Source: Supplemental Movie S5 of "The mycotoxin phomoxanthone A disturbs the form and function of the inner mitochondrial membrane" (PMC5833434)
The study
The authors ask how phomoxanthone A (PXA), a toxic natural product from a fungus, acts on animal cells. They test its effects on mitochondria, including calcium handling, membrane potential, respiration and the shape of the mitochondrial network, in several cell lines.

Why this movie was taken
It is the vehicle control for companion movies in which similar cells, wild-type or knockout, receive PXA. It shows wild-type mouse embryonic fibroblasts (MEF) stably expressing mito-DsRed (red), a fluorescent protein that localises to the mitochondrial matrix. The solvent alone, DMSO (0.1% v/v), was added at about t = 0; there is no PXA. Live spinning disc confocal imaging, 60x oil objective, 561 nm excitation, 37 °C, single panel. The printed clock runs from 0 to about 5 min. The file has 245 frames but only about 71 are distinct, so many repeat; the exact interval between images is not stated for this movie. Scale bar 11 µm.

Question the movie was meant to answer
What do the shape, connectedness and position of the labelled mitochondria do during the five minutes after the solvent is added?

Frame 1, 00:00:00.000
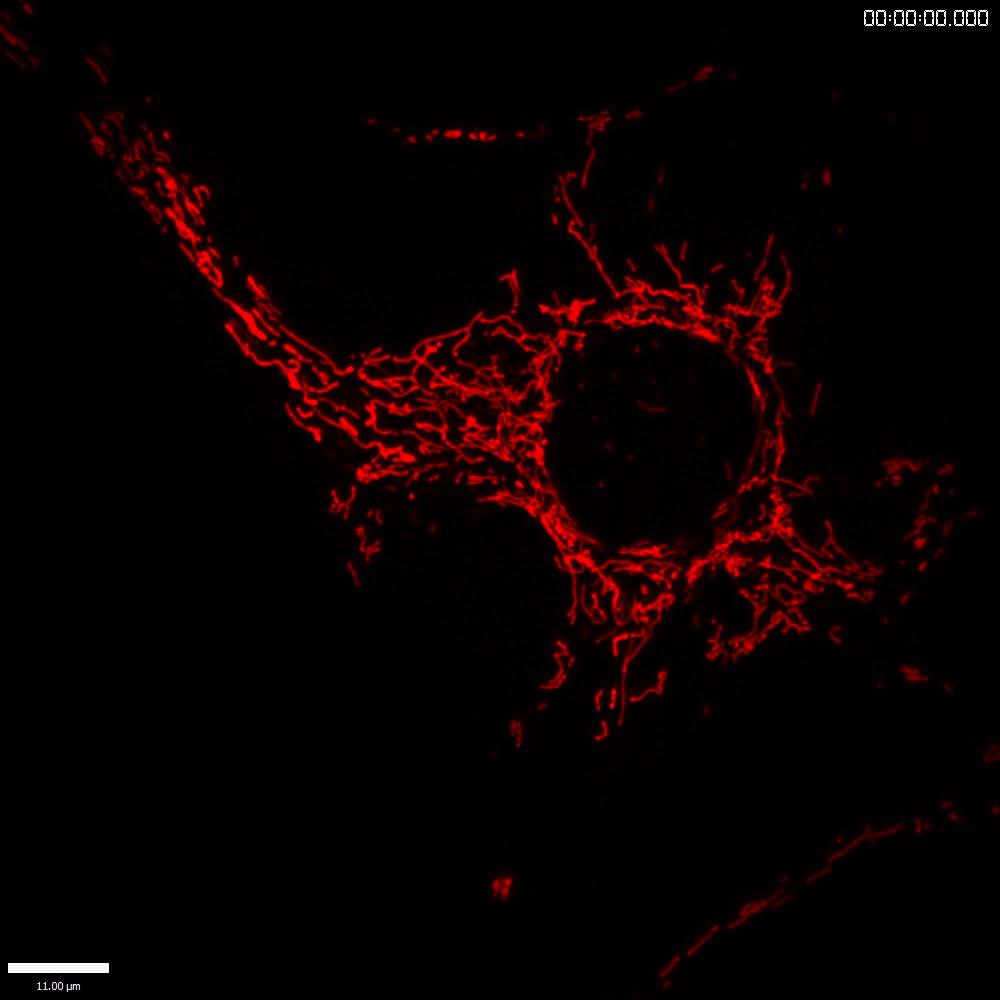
This fibroblast keeps most of its mitochondria as a connected tubular network, with mito-DsRed filling the matrix so that each thread traces one continuous internal compartment. In mammalian cells generally, mitofusins and OPA1 fuse the outer and inner membranes, Drp1 cuts tubules where ER and actin constrict them, and motors carry mitochondria along microtubules. Because matrix reporters need membrane potential only for import, protein already inside marks shape rather than reporting potential moment to moment.

At the start the network looks healthy. Long, branched, looping tubules form a mesh beside the nucleus, the unlabelled disc about 23 µm across, and cage it all round; the few faint spots over it are probably mitochondria above or below it. In the long process, mitochondria lie parallel to its axis, probably along bundled microtubules, and become shorter toward the tip. Single tubules radiate into the thin periphery, where short, separate pieces also occur, so some fragmentation is this cell's baseline; part of it may be tubules leaving the optical section. Rows of mitochondria elsewhere probably belong to neighbouring cells.

DMSO alone tests whether solvent, handling or illumination disturbs the fusion–fission balance. If none does, tubules should keep moving and remodelling without wholesale fragmentation, swelling or collapse.

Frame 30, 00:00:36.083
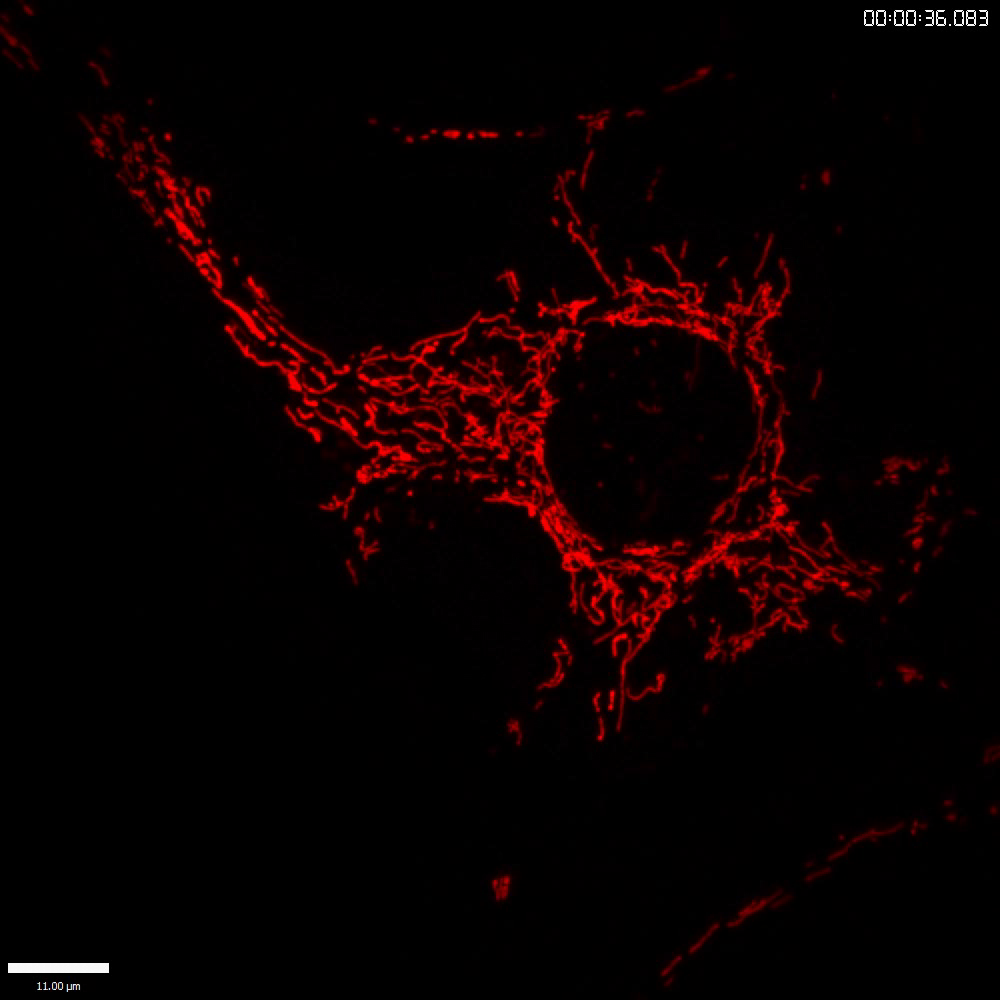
The fibroblast keeps its mitochondrial network connected through the first 36 s in DMSO, and remodelling stays local. Tubules in the mesh beside the nucleus bend and shift against their neighbours, rearranging some loops, while the perinuclear cage and the parallel mitochondria in the long process hold their places to within about 0.1 µm. Most displacements are around a micron or less, far below what continuous motor runs could cover in this time. That suggests that most mitochondria are tethered or held in the network, with motors and cytoskeletal forces tugging on them only briefly.

At the edge of the mesh near the base of the process, a small branched mitochondrion stretches outward by 1–2 µm. Below the nucleus, a hooked piece straightens and lines up end to end with a short rod, but a dim gap stays between them, so this is an approach and not yet evidence of fusion. A faint tubule appearing over the nucleus has probably moved into focus. No swelling or widespread fragmentation is visible, so neither solvent nor illumination has caused an early collapse.

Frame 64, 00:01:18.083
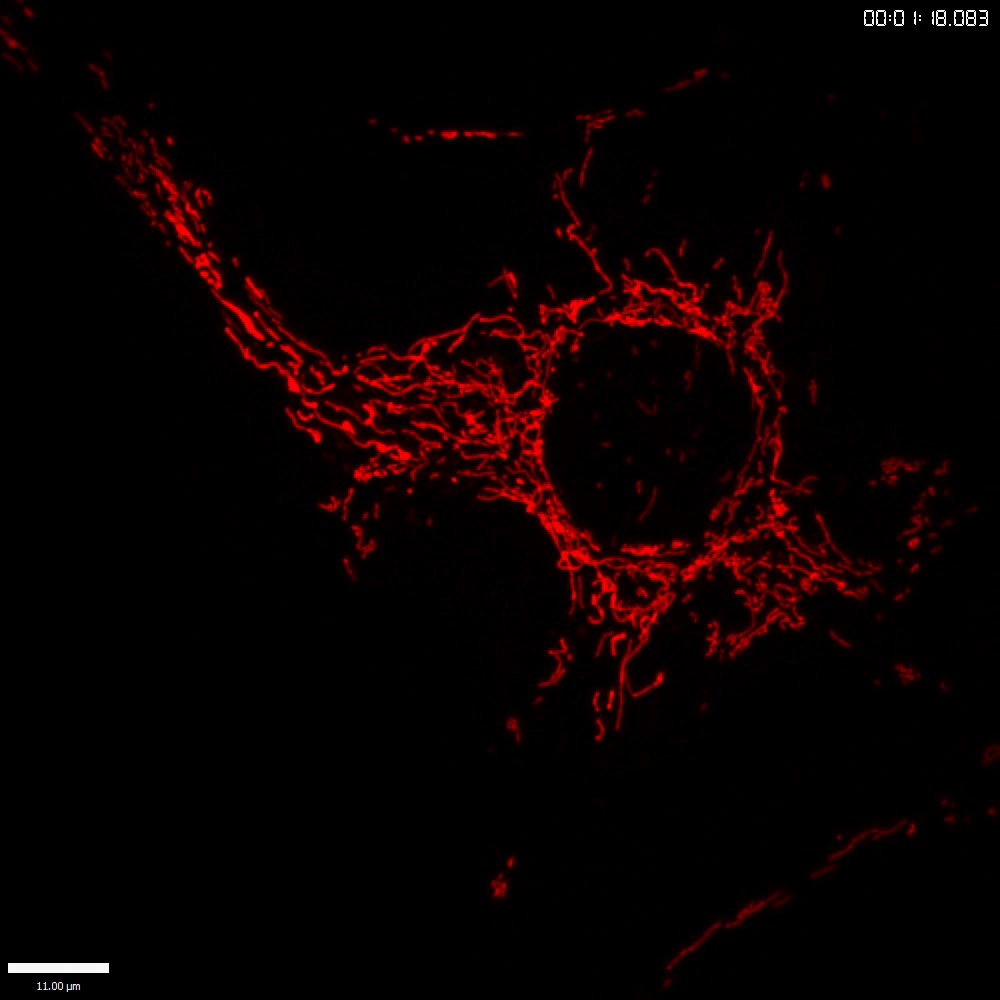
The fibroblast continues to remodel its mitochondria locally in DMSO, and between about 1:06 and 1:18 a few links give way. Beside the cage, a side arm standing on a thick branched mitochondrion leaves it as a short rod. Beyond the nucleus, the cage's outer strand starts to part from a small loop, leaving a bright, rounded end. Far below the cell body, the isolated cluster puts out a bud at 1:12, and by 1:18 a separate piece lies about 2 µm away while the cluster has shrunk, so the piece probably came from it. Drp1-driven scission would produce each change, although the arm may only have been touching its neighbour, and thin links may be out of focus.

Contacts also form. In the branch rising above the nucleus, an outer rod whose tip had lain beside the hooked end of an inner tubule meets it end to end from about 0:42; whether their matrices join cannot be told. The rod and hooked piece below the nucleus come closest near 0:48 without closing their gap, then draw apart, which argues against fusion there. A tubule over the nucleus becomes sharper, probably by entering the optical section.

The cage and the aligned mitochondria in the process keep their arrangement, with no network-wide fragmentation or swelling by 78 s.

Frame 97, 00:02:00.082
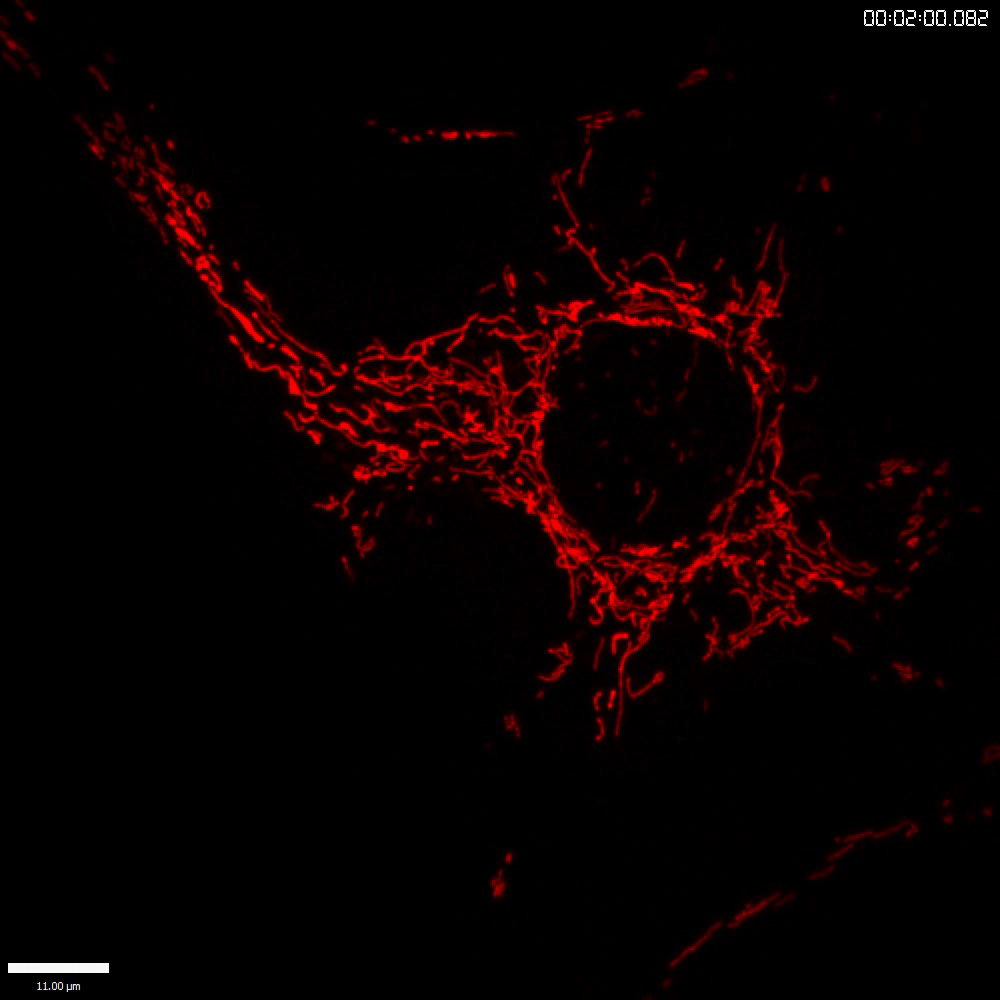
The fibroblast keeps remodelling its mitochondria piece by piece through two minutes in DMSO, without a coordinated shift toward fission. Just above the mesh, the clearest candidate division occurs: a side arm of a small forked mitochondrion loses its link at about 1:24–1:36 and stays as a short rod about 2 µm from its parent. Drp1-driven scission would produce this, although a link too thin or out of focus to see cannot be excluded.

The opposite process is suggested in the row probably belonging to a neighbour: a bead moves about a micron to the end of a thread and by 1:30 is continuous with it, its brightness spread along the thread. Matrix fusion would do this, as might stretching against the thread.

In the mesh, a tubule now runs across its mostly lengthwise neighbours and the spaces around it open, probably as motors or cytoskeletal forces reorient it. Beyond the nucleus, a straight rod bends into a hook, while the gap between the cage's loop and its outer strand widens, favouring a true break. Below the nucleus, strands cross the opened loop without closing it. The small piece near the isolated cluster remains separate. Tubules stay thin, with no general swelling or beading, which argues against solvent or light damage so far.

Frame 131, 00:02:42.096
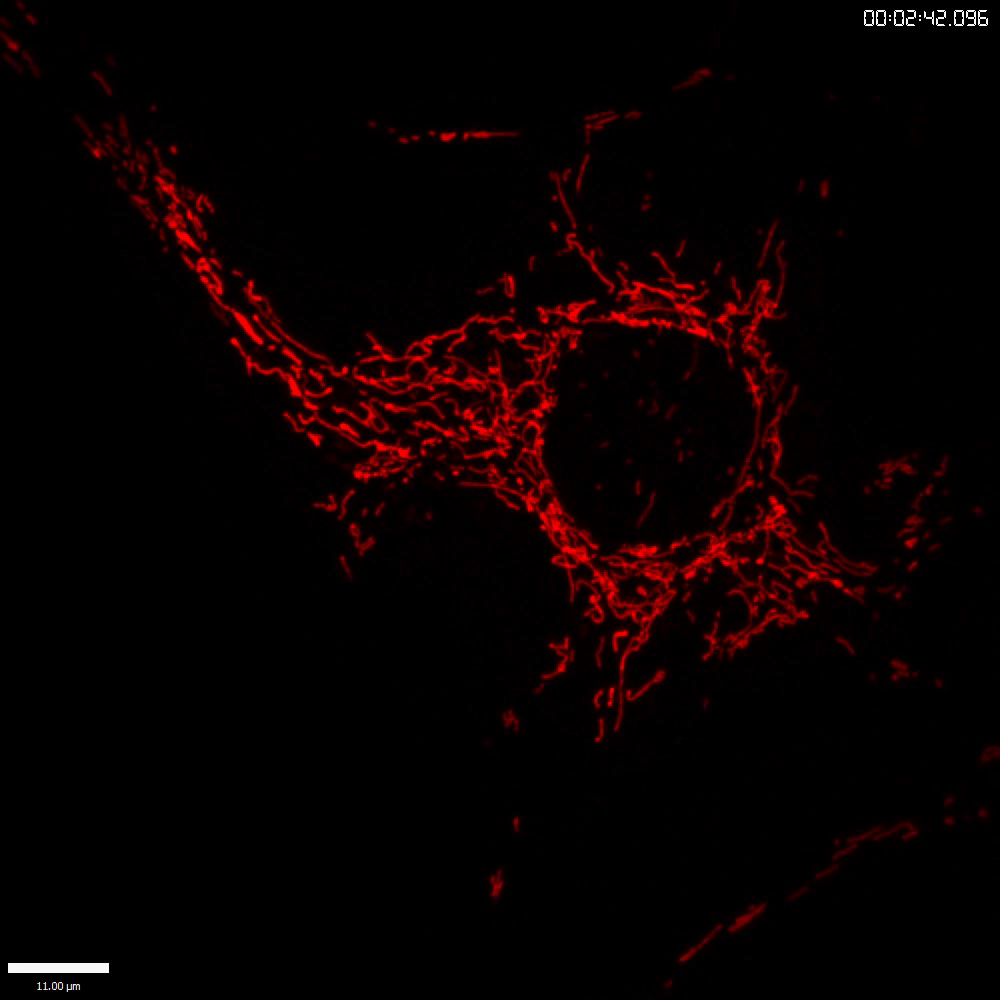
The fibroblast still holds most of its network in place, but two free mitochondria now make longer, directed moves. Far below the nucleus, the small piece near the isolated cluster travels almost 4 µm toward the cell body by 2:36 while the cluster stays put; its fastest step, 1.6 µm in 6 s (about 0.27 µm/s), fits motor transport. Dynein is the likely motor, since minus ends usually lie near the nucleus. Above the cage, the rod that left the thick branched mitochondrion runs about 2 µm outward, perhaps carried by kinesin, which supports its being truly separate. The rod that came away from the forked parent stays separate but hardly moves.

Contacts change too. In the branch above the nucleus, the outer rod and the inner tubule, end to end until 2:00, draw apart from about 2:06. Because both had distinct ends lying side by side at the start, this looks more like touching or transiently fused mitochondria parting than division of one tubule. Beyond the nucleus, the hooked rod straightens and joins the cage's outer strand at about 2:12, forming one continuous-looking thread; contact cannot be told from fusion.

An arched tubule above the nucleus flattens. Tubules remain thin and mostly connected at 162 s, with no sign of solvent- or light-induced fragmentation.

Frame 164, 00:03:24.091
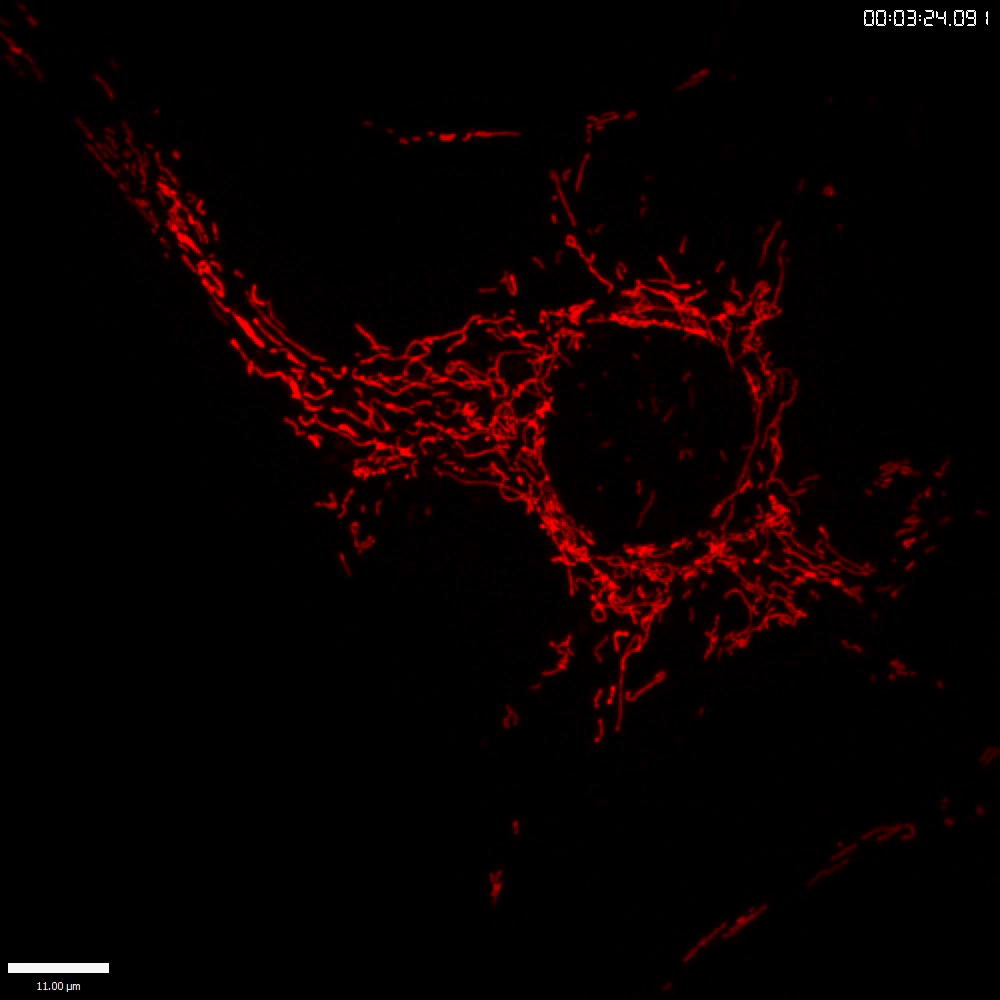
The fibroblast keeps bending and rearranging individual mitochondria while the network around the nucleus stays anchored. In the mesh beside the nucleus, tubules that ran mostly straight become a rounded arc around a widening space, and another along the mesh's lower edge bows outward. Thin tubules held at some points and pulled or pushed at others would probably buckle this way, so the curls need not mean fission. In the long process, by contrast, the aligned mitochondria slide together toward the cell body by about 0.4 µm in this interval; process retraction, actin flow or slow transport could each do this.

In the branch rising above the nucleus, the gap becomes complete by about 2:54, and the hooked end of the inner tubule curls shut into a small ring. The two pieces had touched end to end for a little over a minute. In HeLa cells and MEFs, fusion followed within a minute by fission has been described (PMC3359327), so a brief fusion is possible, but simple contact would look the same.

Beyond the nucleus, the rod that joined the cage's outer strand stays in line with it, and the cage's loop arches over toward the rod's free tip. The fragment far below the nucleus has stopped, fitting intermittent motor transport. The main network stays thin and tubular at 204 s, so DMSO still causes no network-wide fragmentation.

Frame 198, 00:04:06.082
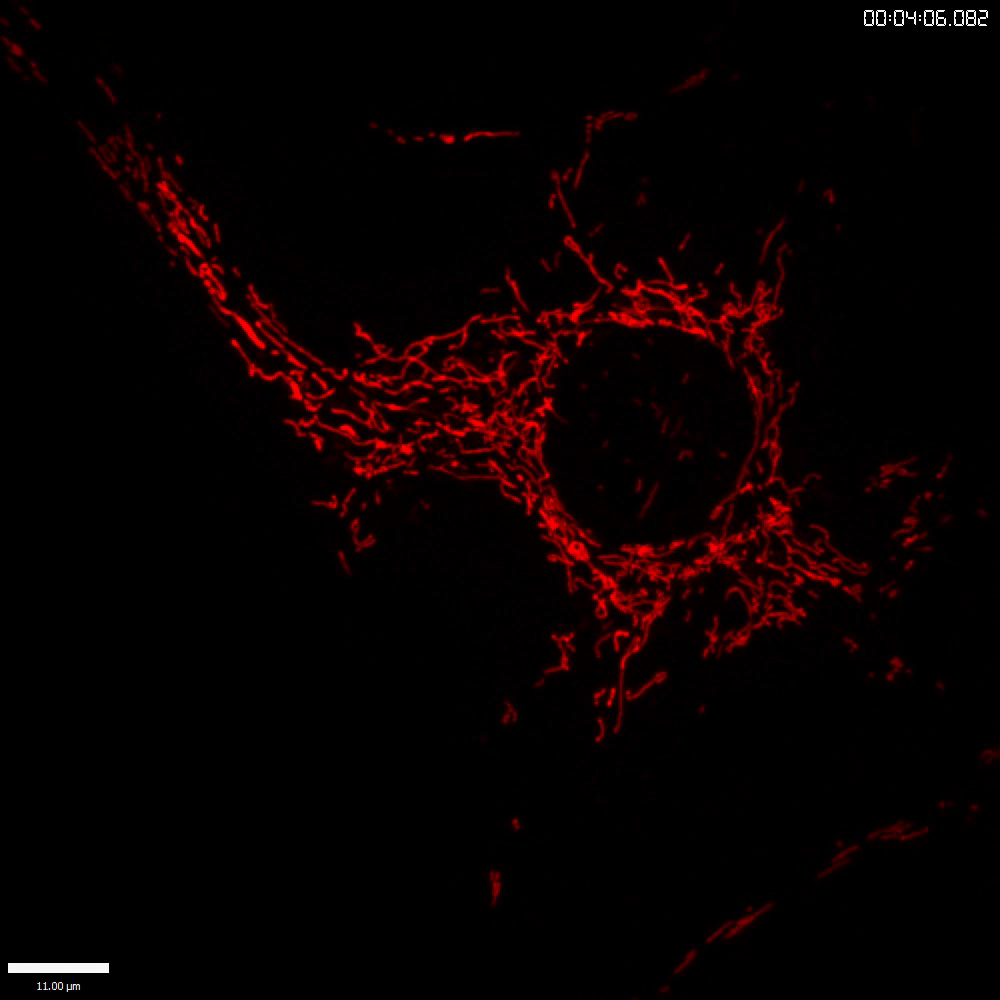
The fibroblast keeps reshaping single mitochondria within a network that stays connected around the nucleus. In the mesh, the rounded arc narrows and then disappears as a distinct loop, which fits a tubule bending under changing tension. On the far side of the cage, the loop that had arched outward draws into a narrow hairpin and keeps that shape. Beside it, the rod joined to the outer strand shows a gap at about 3:36–3:48 and lines up again from 3:54, so the junction is weak, intermittent or partly out of focus, which weakens the case for full fusion.

Above the mesh, the forked parent mitochondrion stays compact until about 3:48, its limbs folded side by side, then extends into a thin rod reaching toward the perinuclear cage. Unfolding, probably with a motor pulling its inner end along a microtubule, would lengthen it this quickly; whether it fuses with the cage cannot be told. The rod it lost remains separate. The rod that had run outward above the cage drifts back by more than a micron, as mitochondria often do when opposing motors alternate.

In the branch above the nucleus, the gap persists, so that contact has ended. The far fragment stays parked, the mitochondria in the process creep slowly on toward the cell body, and tubules show no general swelling or shortening at 246 s in DMSO.

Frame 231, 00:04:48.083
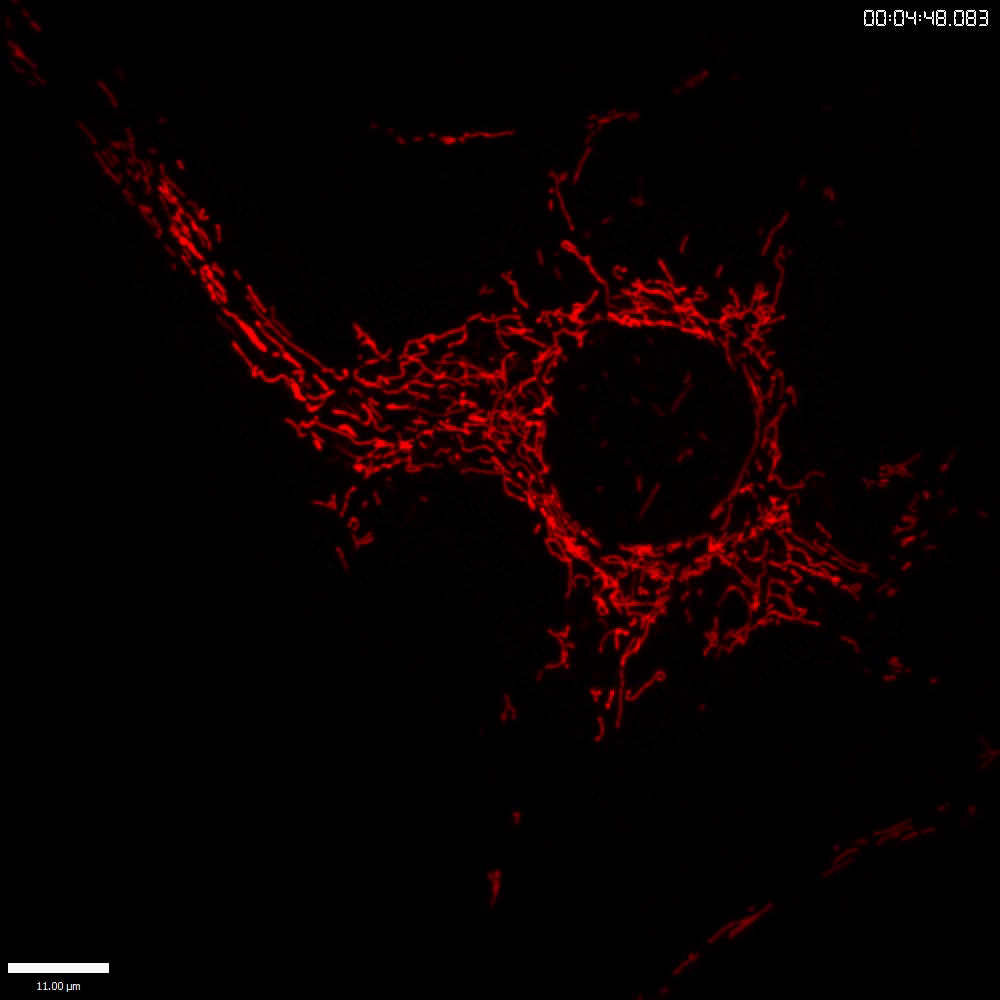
The fibroblast ends nearly five minutes in DMSO with its main mitochondrial network still tubular, connected and anchored around the nucleus. Over the nucleus, two short rods move together, touch tip to tip as a V at about 4:30–4:42, and show a gap again by 4:48. A contact this brief argues against stable fusion, although a transient one would look the same without evidence of matrix mixing. Beyond the nucleus, the rod that had joined the cage's outer strand parts from it at about 4:30, so that union too was temporary. Below the nucleus, a small loop loses its distinct outline as neighbouring tubules rearrange, again fitting reversible bending.

The rod shed by the forked parent above the mesh remains separate, which supports division there. The far fragment advances less than a micron, so its earlier run was a brief episode of transport. Near the base of the process, the neck between a small ring-shaped mitochondrion and its forked partner thins and dims. The aligned mitochondria in the process have now slid almost 2 µm toward the cell body since the start, so the network is anchored at the nucleus but not along the process.

In this cell, then, solvent, handling and illumination caused no general fragmentation or swelling. Rapid network-wide fragmentation in similarly imaged wild-type cells given PXA could not readily be blamed on them.

